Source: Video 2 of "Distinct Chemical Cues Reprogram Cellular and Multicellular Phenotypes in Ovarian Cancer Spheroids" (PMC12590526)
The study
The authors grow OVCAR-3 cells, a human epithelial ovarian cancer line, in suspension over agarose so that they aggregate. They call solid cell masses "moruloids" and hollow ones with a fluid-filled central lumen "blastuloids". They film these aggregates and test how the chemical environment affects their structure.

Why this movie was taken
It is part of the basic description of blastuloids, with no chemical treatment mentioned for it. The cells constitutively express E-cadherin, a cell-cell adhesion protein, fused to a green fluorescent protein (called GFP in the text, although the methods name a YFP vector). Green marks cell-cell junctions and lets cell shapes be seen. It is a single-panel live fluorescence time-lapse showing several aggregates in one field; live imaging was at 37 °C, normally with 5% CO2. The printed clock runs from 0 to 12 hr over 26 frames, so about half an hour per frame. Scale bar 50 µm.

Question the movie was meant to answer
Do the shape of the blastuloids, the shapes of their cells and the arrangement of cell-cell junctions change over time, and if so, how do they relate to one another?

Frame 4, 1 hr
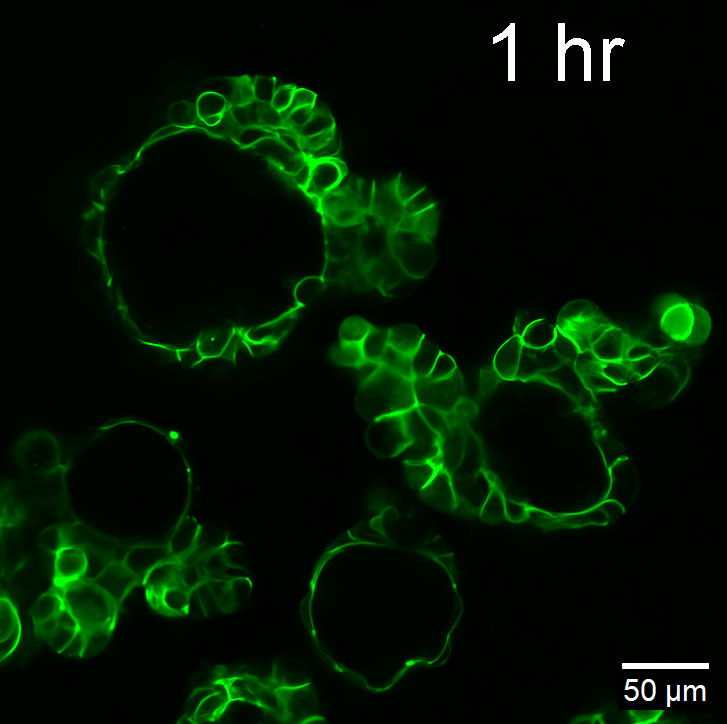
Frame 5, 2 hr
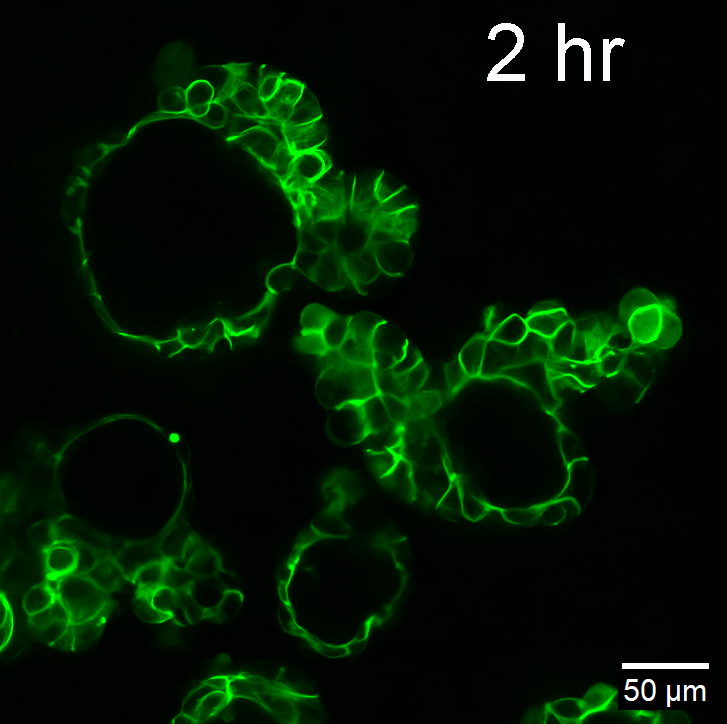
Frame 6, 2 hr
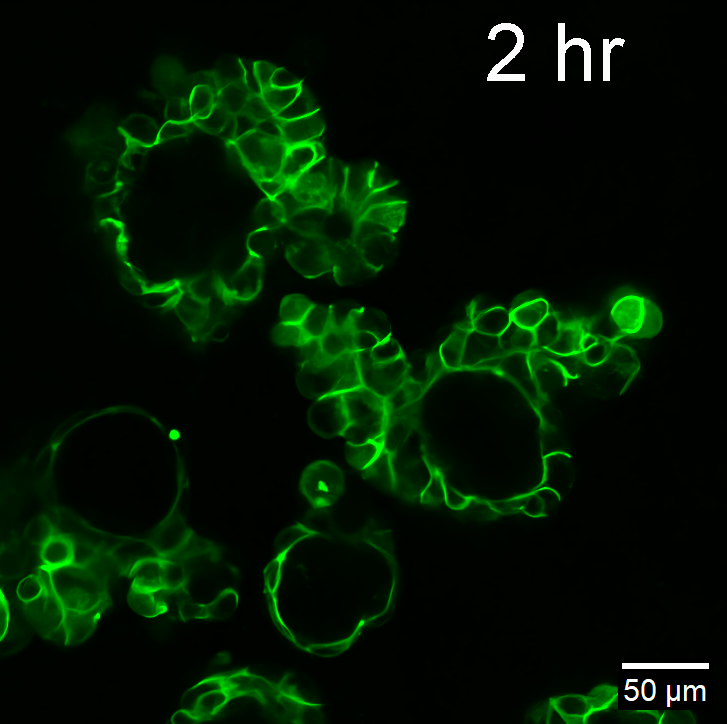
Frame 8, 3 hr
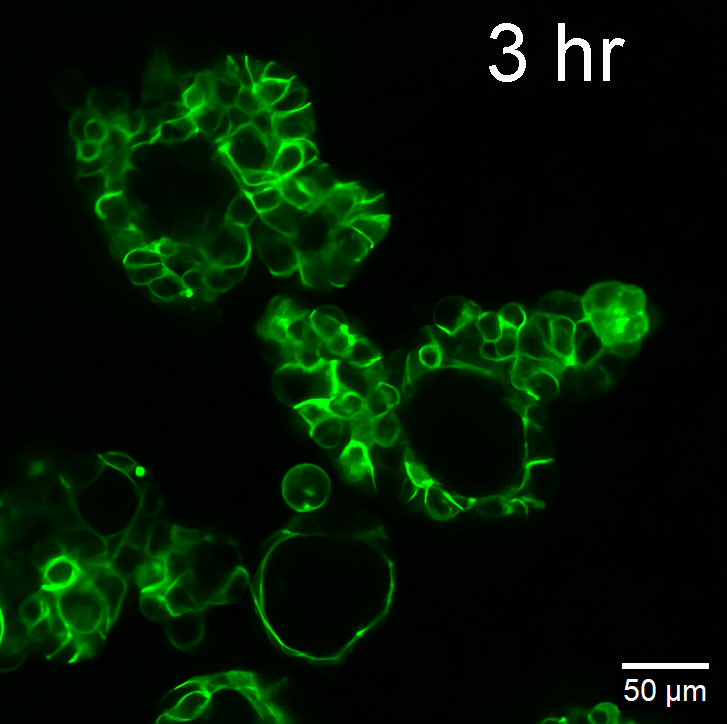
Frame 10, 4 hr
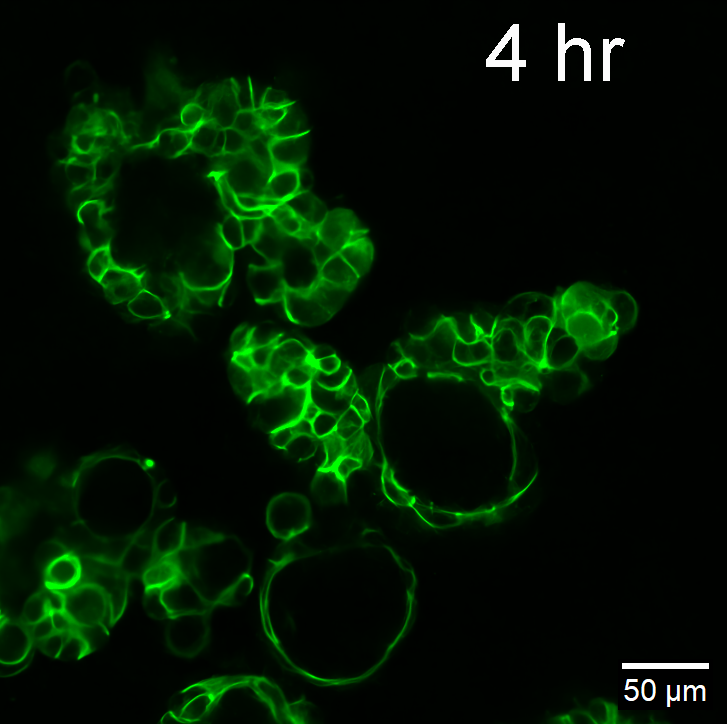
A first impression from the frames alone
Wall cells switch reversibly between a flat, tangential-junction state and a rounded or tall, radial-junction state with lumen size. Seen: when a lumen is wide, its lining is thin and E-cadherin contacts run along it; after a collapse the same wall shows rounded or tall cells with junctions pointing outward (largest frames 5-7 and 24-26; cluster-side 16-17; thin-walled 23-24). The thin-walled and cluster-side walls flatten again on refilling. Inference: junction direction tracks wall stretch, and cell contacts survive repeated squamous-to-cuboidal changes within about half an hour, probably too fast for a change of cell fate. Which comes first, pressure loss or cell contraction, is not resolved.

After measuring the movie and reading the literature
Wall cells flatten and fatten as cavities fill
In three hollow ovarian cancer cell balls in one movie, the wall looked thin with flat cells when the cavity was wide and thicker with rounded or tall cells after collapse, partly reversing on refilling, which the authors already describe and show in their own figure from this movie.

What cannot be tested comes first: one optical plane every half hour, with no tension reporter and no single-contact tracks, cannot show what starts a collapse, whether the same contacts survive, or the true 3D cell shape.

What is seen is clear. In three hollow ovarian cancer aggregates in one movie, walls are thin and cells flat when the cavity is wide. After collapse, cells bulge or stand tall with contacts pointing outward. Measured thickness rose in 10 of 10 large collapse steps, and in every one at two other thresholds. It fell in 10 of 11 large refill steps (tables of). Contacts turned outward in 9 of 10 collapses and back in 9 of 11 refills.

The junction part is weaker than the first reader's title. Step changes in junction direction follow lumen size significantly in only one of three aggregates (-0.78, against -0.37 and -0.24), absolute size does not predict it in that aggregate (-0.26), and in the largest one contacts did not turn back on partial refilling. The change is graded, not two states.

Sectioning is the main artefact. For: thickness-radius slopes in two aggregates fit slicing of a fixed shell and not a thin deflating one; the thin-walled section area stays constant; the largest lumen's edge blurs as it shrinks. Against: the largest aggregate's wall area in section more than doubles, aggregates do not change together, and tall cells are sharply outlined. I think real reshaping dominates (0.75), with some shift of plane mixed in.

Two other movies with cytoplasmic label agree by eye on thickness. The acid-arrested E-cadherin movie has steady lumen and junction direction, although its wall thickens slowly and radius and thickness still correlate. The junction change itself could not be repeated in another movie.

The best reading is a roughly volume-conserving cell layer reshaped as lumen fluid leaves and returns. That is inferred; leak, contraction and junction weakening remain open as triggers, since all changes fall in the same half-hour step.

None of this is new. The source paper says cells are columnar-like in collapse and squamous in expansion, with altered contacts. Its Figure 1K uses frames 11, 14, 17 and 21 of this very aggregate, and SI Figure 1 plots diameters and roughly constant cell volume. Lumen fluctuations were reported in 2021, and organoid inflation-collapse cycles elsewhere. What I add is numbers, and a hint of history dependence whose sign differs between aggregates. The finding is real, ordinary for this system and already published.

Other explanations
1. Off-centre or oblique section. For: slicing a fixed shell predicts a slope near -1, inside the B and C intervals; C's annulus area is constant (slope 0.02), B's nearly so (-0.28); A's inner edge blurs as it shrinks (rho -0.83) and edge width rises in collapse steps in B (-0.62). Against: A's annulus area grows from about 4150 to 10100 um2 (slope -1.10), which a fixed uniform sphere cannot give, though A's wall is uneven; B and C edge width is unrelated or weakly related to absolute size (0.00, -0.27); neighbours do not shift together. No aggregate passes every test. Sole cause about 0.12; partial contributor likely.
2. Wall contraction starts the collapse. For: the paper lists it as possible. Against: no test exists here. About 0.3 as initiator, compatible with the best explanation.
3. Junction weakening starts it (the paper's emphasis). For: 2 mM EDTA collapses lumens. Against: junctions stay bright in collapsed walls; +4 mM Ca and 0.25 mM EDTA leave cycling unchanged. About 0.15 as initiator.
4. Cell fate switch: implausible in 30 min; about 0.02, no marker tested.

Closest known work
Nearest: PMC12590526, the source paper (opened): same movie, same cells, same statement. Left as new: only my numbers for thickness and junction angle, no new biology. PMC8358442 (part opened; keyword search empty): lumen size fluctuations in OVCAR3, G1M2 and ascites blastuloids; cell shape not described in the part read. PMC7903752 (passages): organoids inflate and suddenly collapse, rupture model; no squamous-to-columnar cycle in the passages read. PMC8664257 (abstract only): Hydra inflation cycles stretch tissue. Superelastic domes and blastocyst collapse are remembered leads, not tested.

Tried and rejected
Threshold hole-filling lost many lumens; replaced by ray casting. Lead/lag: strongest at lag 0 in all three, so no order. Pure section artefact: opposed by A's annulus area, favoured by the B and C slopes, so not fully excluded. Junction angle as a function of absolute lumen size: failed in B (-0.26). History rule: opposite signs between aggregates. Acid movie: thickness-radius correlation (-0.78) without cycling, so that correlation alone is not proof.

